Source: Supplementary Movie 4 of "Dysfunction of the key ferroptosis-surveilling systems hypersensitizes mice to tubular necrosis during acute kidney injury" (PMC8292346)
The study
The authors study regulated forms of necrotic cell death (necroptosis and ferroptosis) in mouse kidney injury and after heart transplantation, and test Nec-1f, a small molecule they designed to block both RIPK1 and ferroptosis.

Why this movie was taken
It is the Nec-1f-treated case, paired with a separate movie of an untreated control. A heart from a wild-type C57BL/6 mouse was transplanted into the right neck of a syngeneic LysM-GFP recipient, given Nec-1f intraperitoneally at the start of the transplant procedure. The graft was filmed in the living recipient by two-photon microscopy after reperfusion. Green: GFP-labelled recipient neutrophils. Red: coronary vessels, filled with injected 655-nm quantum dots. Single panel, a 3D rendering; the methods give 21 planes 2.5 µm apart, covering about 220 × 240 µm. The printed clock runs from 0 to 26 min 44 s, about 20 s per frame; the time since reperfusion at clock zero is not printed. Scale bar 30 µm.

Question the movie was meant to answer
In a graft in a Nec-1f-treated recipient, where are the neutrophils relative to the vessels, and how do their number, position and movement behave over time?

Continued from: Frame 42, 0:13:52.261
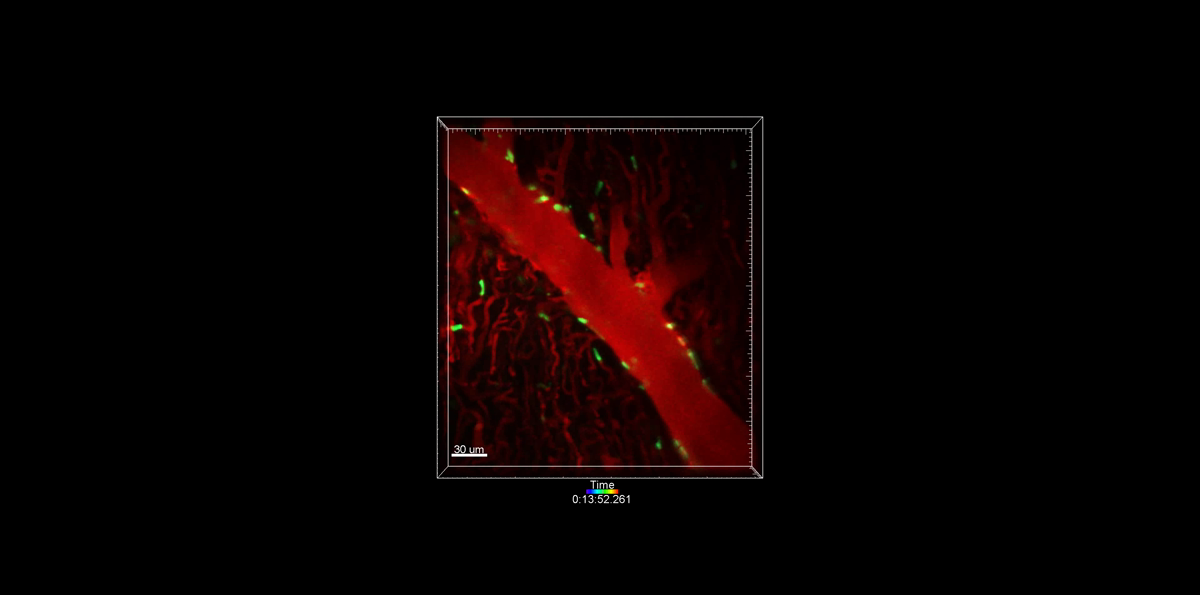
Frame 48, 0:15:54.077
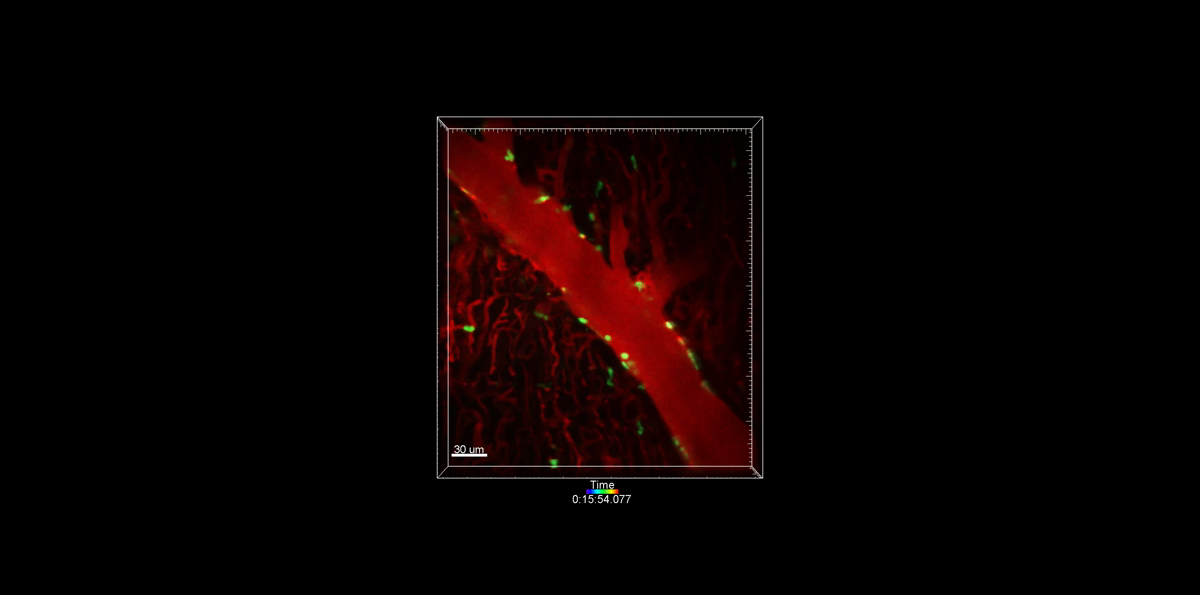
Capillary neutrophils now travel while a few contacts on the large vessel become lasting. The elongated neutrophil beside the vessel holds for about a minute, then bends and advances roughly 20 µm within another minute, with its fastest step about 11 µm in 20 s. That is quick for crawling alone, so flow may be pushing it around a turn in a poorly filled capillary. The edge neutrophil instead glides about 10 µm inward over a minute, then stops by a dye-filled capillary. After its earlier slide outward, this favours active crawling back and forth. The neutrophil above it shifts about 7 µm, then vanishes.

The shoulder's bright cell leaves within 20 s, and a streak briefly extends from a held neutrophil along a small side vessel. On the opposite wall, brief streaks precede two bright round neutrophils; the first holds for at least 20 s, too briefly to call arrest. Upstream or downstream of them, a faint spot on that wall becomes a bright neutrophil and stays for a minute. At a side branch, the LysM-GFP patch on dye-bright material roughly doubles in area, so a small group may be starting. A contorted cell persists deeper in the bed, and no wall crossing is clear.

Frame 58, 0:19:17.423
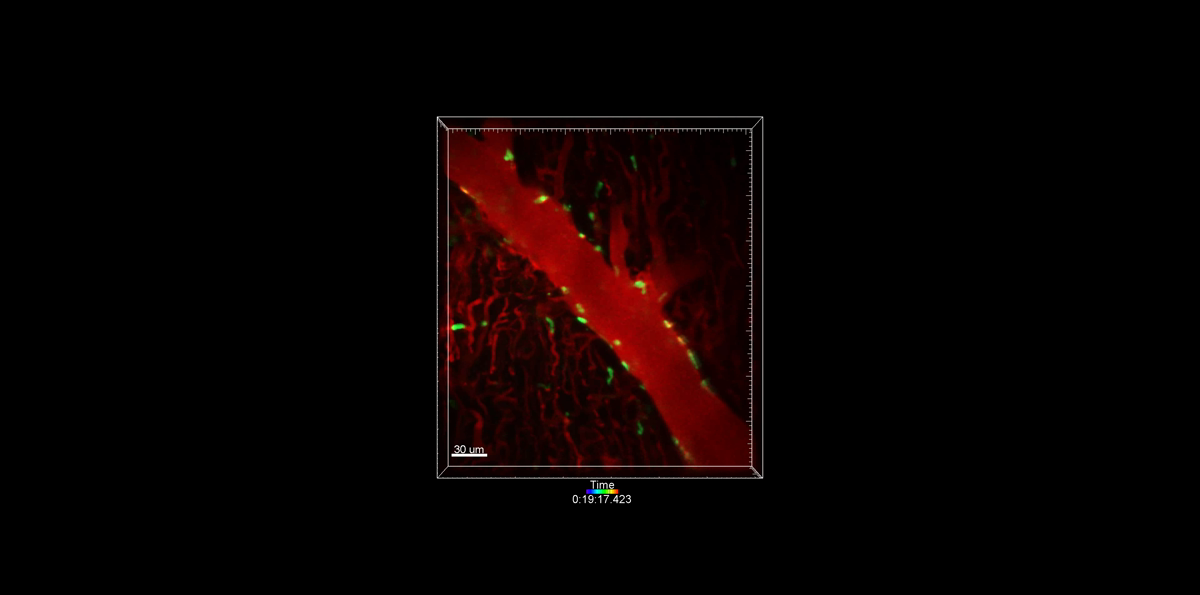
Some capillary neutrophils now crawl actively while the large vessel keeps exchanging brief contacts around its held cells. The edge neutrophil pauses, rounds and bends for over a minute, as if sampling a capillary turn, then elongates and goes back about 10 µm toward the edge. This second reversal is hard to explain by steady flow. Another neutrophil near the large vessel moves about 10 µm in over three minutes, turning to line up with a dye-filled capillary. That slow, shape-changing advance suggests crawling, probably inside the lumen.

The two bright round neutrophils on the opposite wall leave within 40 s, so they never arrested, but other round cells are caught at the first one's site twice more and let go again. Beside the long-held cell there, a bright newcomer appears and dims; signal then remains in nearly every view for over two minutes, probably slow arrest, though replacement is possible. On the shoulder, streaks between held cells form and clear again, supporting a shared rolling lane. The side-branch patch grows to two bright lobes that persist, probably two or more neutrophils held together. Most other held cells stay, with no clear wall crossing.

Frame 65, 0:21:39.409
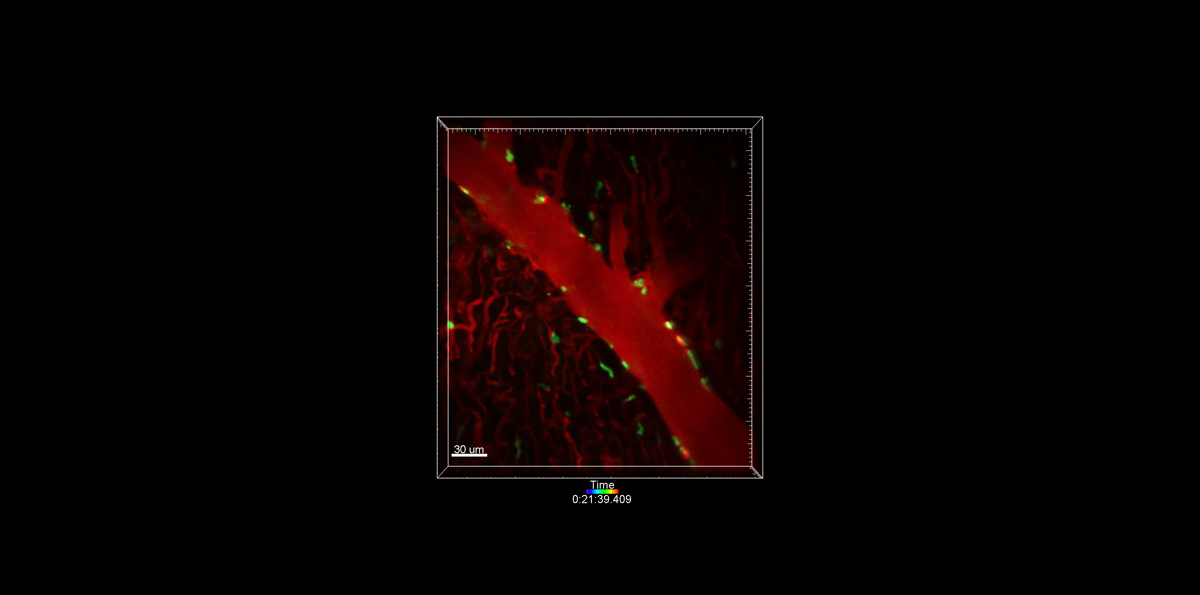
A short burst of neutrophil contacts sweeps the large vessel and adds little lasting adhesion. Over about 20 to 40 s, a train of four or so cells builds along the wall between two held neutrophils, while more spots appear on the shoulder; nearly all clear within another minute. A brief local slowing of flow could explain this, as could a pulse of rolling cells. One bright cell holds nearly still for about a minute, creeps about 10 µm along the wall in 40 s and is gone. The newcomer I read as slow arrest also leaves, so both were prolonged but reversible contacts. A small dim neutrophil on the same stretch brightens and stays, so it probably arrested.

In the capillary bed, the neutrophil aligned with a dye-filled capillary advances about 12 µm in 2 min 20 s, shortening as it goes, which fits intraluminal crawling. Its neighbour uncurls and reorients with little net travel. The edge cell reaches the boundary and rounds up.

At two held sites, dye signal brightens beside neutrophils, suggesting trapped aggregates or dye uptake. The two or three cells at the side branch persist together without growing in this interval, and no wall crossing is clear.

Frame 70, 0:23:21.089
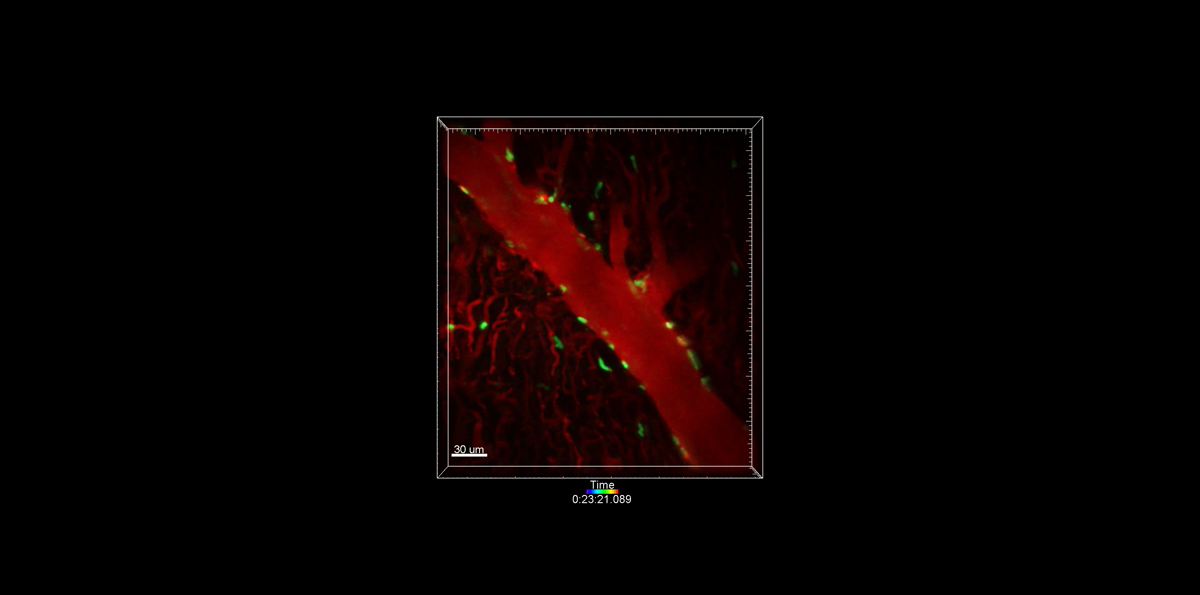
Capillary transit and retention continue side by side, while one neutrophil held on the large vessel's wall since the first frame is lost. Between the side branches, its LysM-GFP signal fades in place over about a minute while the dye beside it stays. The cell may have let go, moved out of depth or died and leaked its GFP; the remaining dye is probably a wall-bound aggregate. Rolling streaks pass the spot, but no neutrophil appears outside the wall there.

Deep in the capillary bed, a neutrophil appears dimly and within 20 s is bright and round at the same spot, so flow probably delivered it and it lodged there, or it moved up into the imaged depth. The edge cell, about 28 µm away, has not left, so this is a separate arrival. Two other capillary cells clear in the same period.

The neutrophil crawling along a dye-filled capillary advances about 5 µm and lengthens along it, slower than before. Its neighbour curls again with little net travel, more like probing than directed migration.

On the shoulder, a round neutrophil newly touches a held one. At the side branch, the lower lobe draws in toward the upper one without loss of total signal, so the group rearranges rather than shrinks.

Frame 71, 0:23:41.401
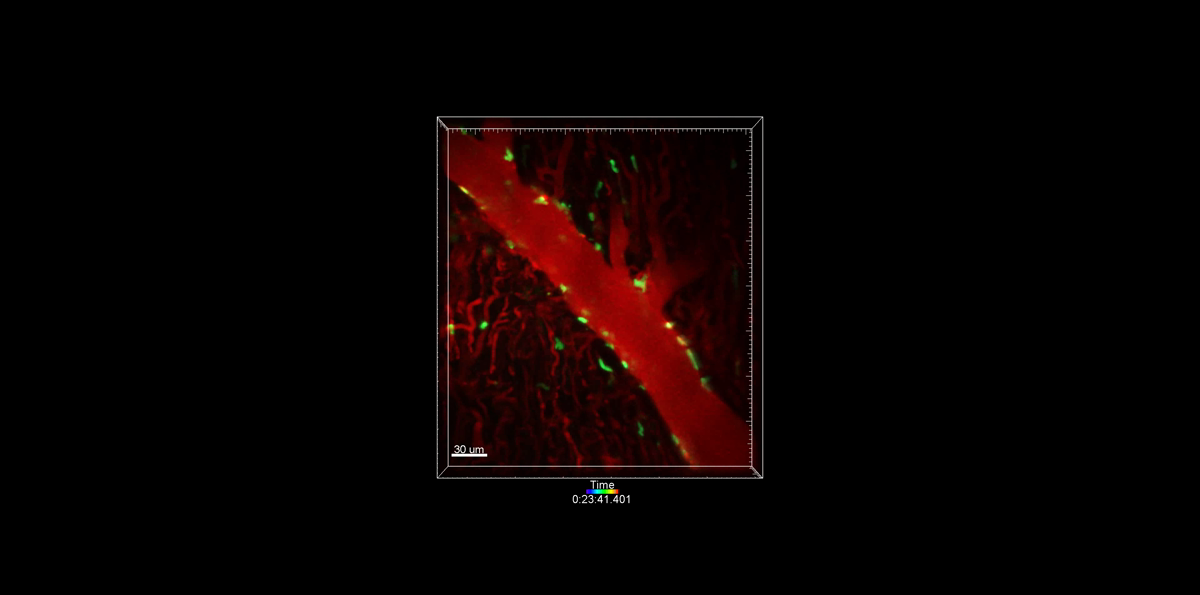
Wall contacts remain brief, while the capillary neutrophil that had just arrived now looks held. On the shoulder, the round neutrophil touching a held one is gone after 20 s and its partner stays, so that contact did not mature into arrest. A dim spot appears beside a firmly held cell on the opposite wall, probably another passing roller. The deep capillary newcomer keeps its position and shape, which supports lodging, though 20 s is short.

The neutrophil aligned with a dye-filled capillary shortens into a broader body with little net travel, suggesting a pause in its crawl. An elongated neutrophil appears among the small vessels above the side branches, too suddenly for crawling from its visible neighbours, so flow probably delivered it. Farther out, another cell fades, through washout or a move out of depth.

At the side branch, a dim streak of dye-overlapped signal beside the group clears, probably a passing cell, while the group itself draws together into one compact, bright patch and loses nothing. No wall crossing is visible.

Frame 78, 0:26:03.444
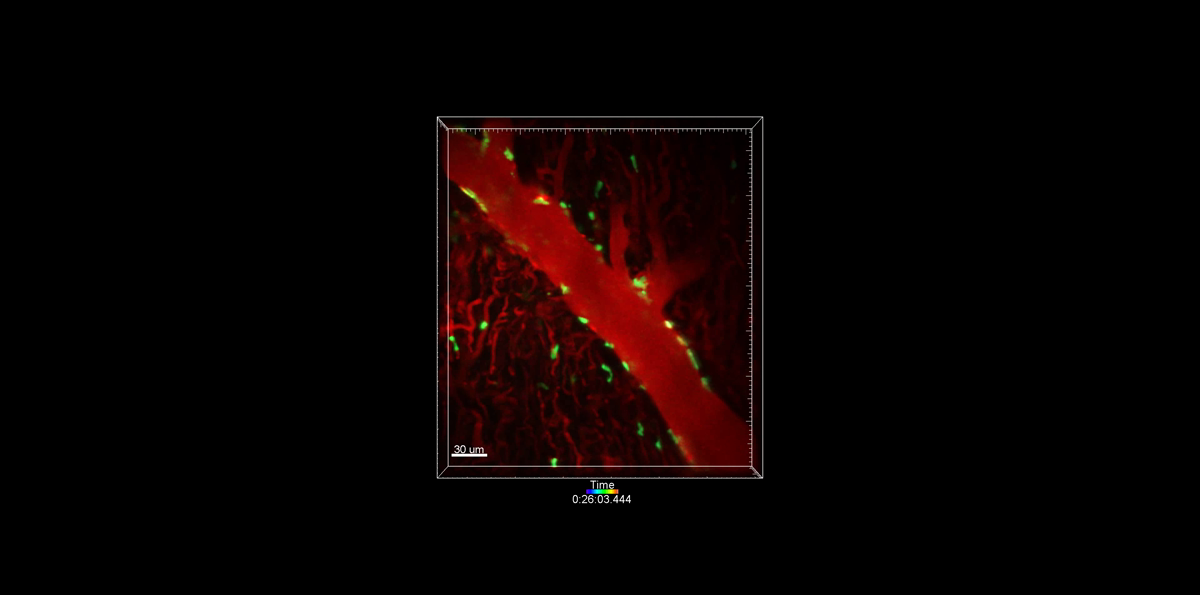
Neutrophil traffic through the capillaries stays fast, while the cells held there change shape or crawl slowly. Beside the large vessel, a branched neutrophil and a winding LysM-GFP trace appear next to a held cell and are gone 20 s later, which fits flow through poorly dye-filled capillaries. The contorted neutrophil swings round within 20 s, then bends and curls in place for two minutes, again more like probing than migration. The paused crawler lengthens and advances about 7 µm along its capillary, so the pause was temporary. The deep newcomer has now kept its position for over two minutes, strengthening the case for lodging, while the edge cell shifts about 10 µm along the boundary and stretches.

On the large vessel, the dim spots beside held cells clear, as expected for rollers. Signal lengthens along one wall upstream or downstream of the shoulder, too recently to call arrest. The side-branch group is growing again: its compact patch has brightened and spread over two minutes, and a separate cell now lies below it, with diffuse signal that may be a passing neutrophil. Firmly held cells persist, and no clear wall crossing appears.

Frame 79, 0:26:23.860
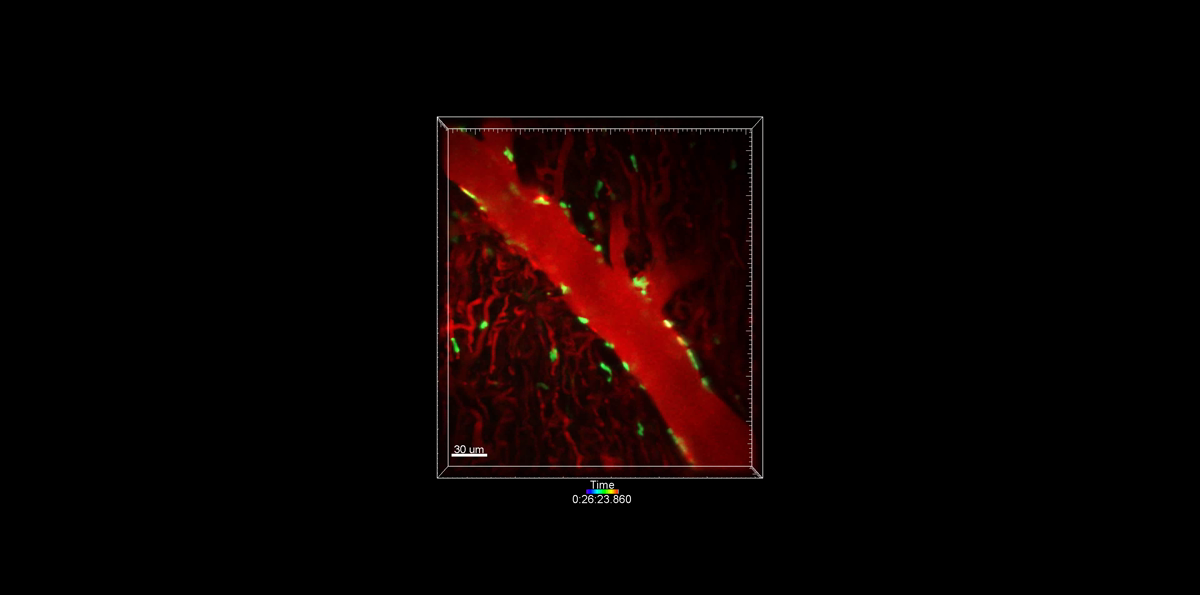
The graft's capillaries again clear passing neutrophils within 20 s, while the cells held on the large vessel's wall stay put. Three cells are gone: one in the capillary bed at the field boundary, one just outside the large vessel, and one at its far upper side branch. They were probably swept away by flow or moved out of the imaged volume.

The edge neutrophil draws its two-lobed body into one rod with little net travel, as when a stretched cell pulls its parts together in a narrow lumen. The capillary crawler shortens again, so its advance seems to alternate between extension and contraction. The deep newcomer has now stayed lodged for about three minutes.

On the wall, the lengthened signal resolves into a long held cell and a separate spot beside it. At the side branch, the diffuse signal clears, as expected for a passing neutrophil, but a compact round cell stays beneath the group, which keeps the size it has gained. No wall crossing is clear; without the control, limited recruitment cannot be credited to Nec-1f.

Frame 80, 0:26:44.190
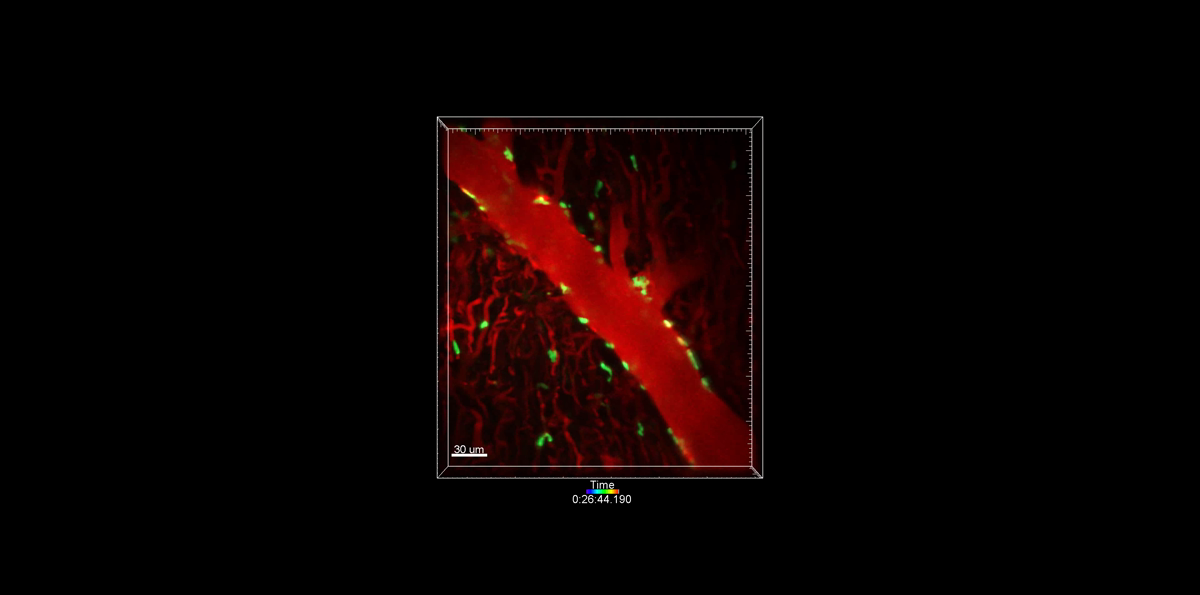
The capillary bed takes in one more neutrophil while nearly all the held cells keep their places. Far from the large vessel, a bright hairpin-shaped neutrophil appears within 20 s. Its nearest visible neighbour, a dim cell about 45 µm away, has not moved, so flow probably delivered it, though rising from deeper tissue is possible. Its bend meets the end of a thin dye-filled capillary, so it may be folded over a branch point with an arm in each daughter vessel. One frame cannot show whether it will lodge. Two faint traces nearby are probably passing cells.

The deep newcomer stays lodged, the capillary crawler barely moves, and the side-branch group keeps its lower cell.

Over nearly 27 minutes, held neutrophils rise by about half, from roughly 20 to 30, as single cells lodge or arrest and one group builds at the side branch; most other contacts release. Some of the rise may be cells that were too dim to see at first, since several held cells also brighten. Clear wall crossing was never seen. This fits slow, limited recruitment, but attributing it to Nec-1f needs the control.

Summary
Recipient blood perfuses the transplanted heart, and LysM-GFP neutrophils arriving in it meet the wall of a large coronary vessel, probably a vein, or squeeze through capillaries. About two dozen are visible at 0:00. Contacts divide early into brief touches lost within 20–40 s, probably selectin-mediated rolling, and firm, probably integrin-mediated adhesion. New arrests begin early: a cell caught on the wall facing the capillary bed at 2:22 is still there at 26:44, and others follow from about 4:04, 7:47, 14:53 and 19:17. One cell held since 0:00 loses its GFP signal at about 23 min, leaving dye behind.

Capillary neutrophils lodge, change shape, crawl slowly or pass within one frame, and some hold dye back until they move. At a side branch, a group builds in two steps, about 14–18 min and after about 23 min. Held cells rise from roughly 20 to 30, so retention slowly outpaces release, although part of the rise may reflect brightening. Nec-1f should limit the death signals that drive recruitment, but this movie does not measure cell death.

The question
Partly answered. Neutrophils lie mainly along the large vessel's wall (0:00, 6:46, 13:52, 26:44) and inside capillaries (23:21, 26:44). The pair beside the vessel that looked extravascular was probably inside a capillary, because dye fills its path when the cells leave. I saw no clear wall crossing. Held numbers rise by about half. Held wall cells keep their places, most other contacts are brief, and a few capillary cells crawl (12:10–26:44). Recruitment is limited next to the paired control: there LysM-GFP signal covers about 40% of the field throughout, against 2–3% here at the same brightness cutoff, and neutrophils crowd in dense clusters in and around the vessels from clock zero. That agrees with the authors' report of fewer extravasating cells with Nec-1f. Still, these are two different fields with unknown display settings and no printed time since reperfusion, so two movies alone cannot prove the drug's effect.

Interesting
1. Neutrophils gather at a dye-bright patch beside a side branch: it carries little LysM-GFP at 0:00, two lobes by about 18 min and a larger lobed group at 26:44. Disturbed flow, a platelet deposit or damaged endothelium could make it sticky. The gain is clear; the cause is a guess. Platelet and P-selectin labels, with local flow measurements, would test it.

2. A capillary neutrophil near the field edge moves outward, inward and outward again (12:10–19:17). This could be intraluminal patrolling that includes travel against flow; on cultured endothelium under flow, neutrophils do crawl against it (PMC10503216). I am moderately confident it crawls, assuming it stays one cell, but flow direction is unknown. Faster imaging with tracked red cells and Mac-1 (CD11b/CD18) blockade would test it.

3. Capillary plugs come and go. Dye follows a moving neutrophil in the first three minutes, and fills the path of the queued cells after they leave (about 5 and 12 min). A dye-bright body fixed from 3:23 becomes a streak at about 10:50 and is gone by 11:10; it may have been a small thrombus, but dye along its path does not rise afterwards. I am fairly confident neutrophils hold dye back, less so about the thrombus. Platelet or fibrin labelling and red-cell tracking would test both.

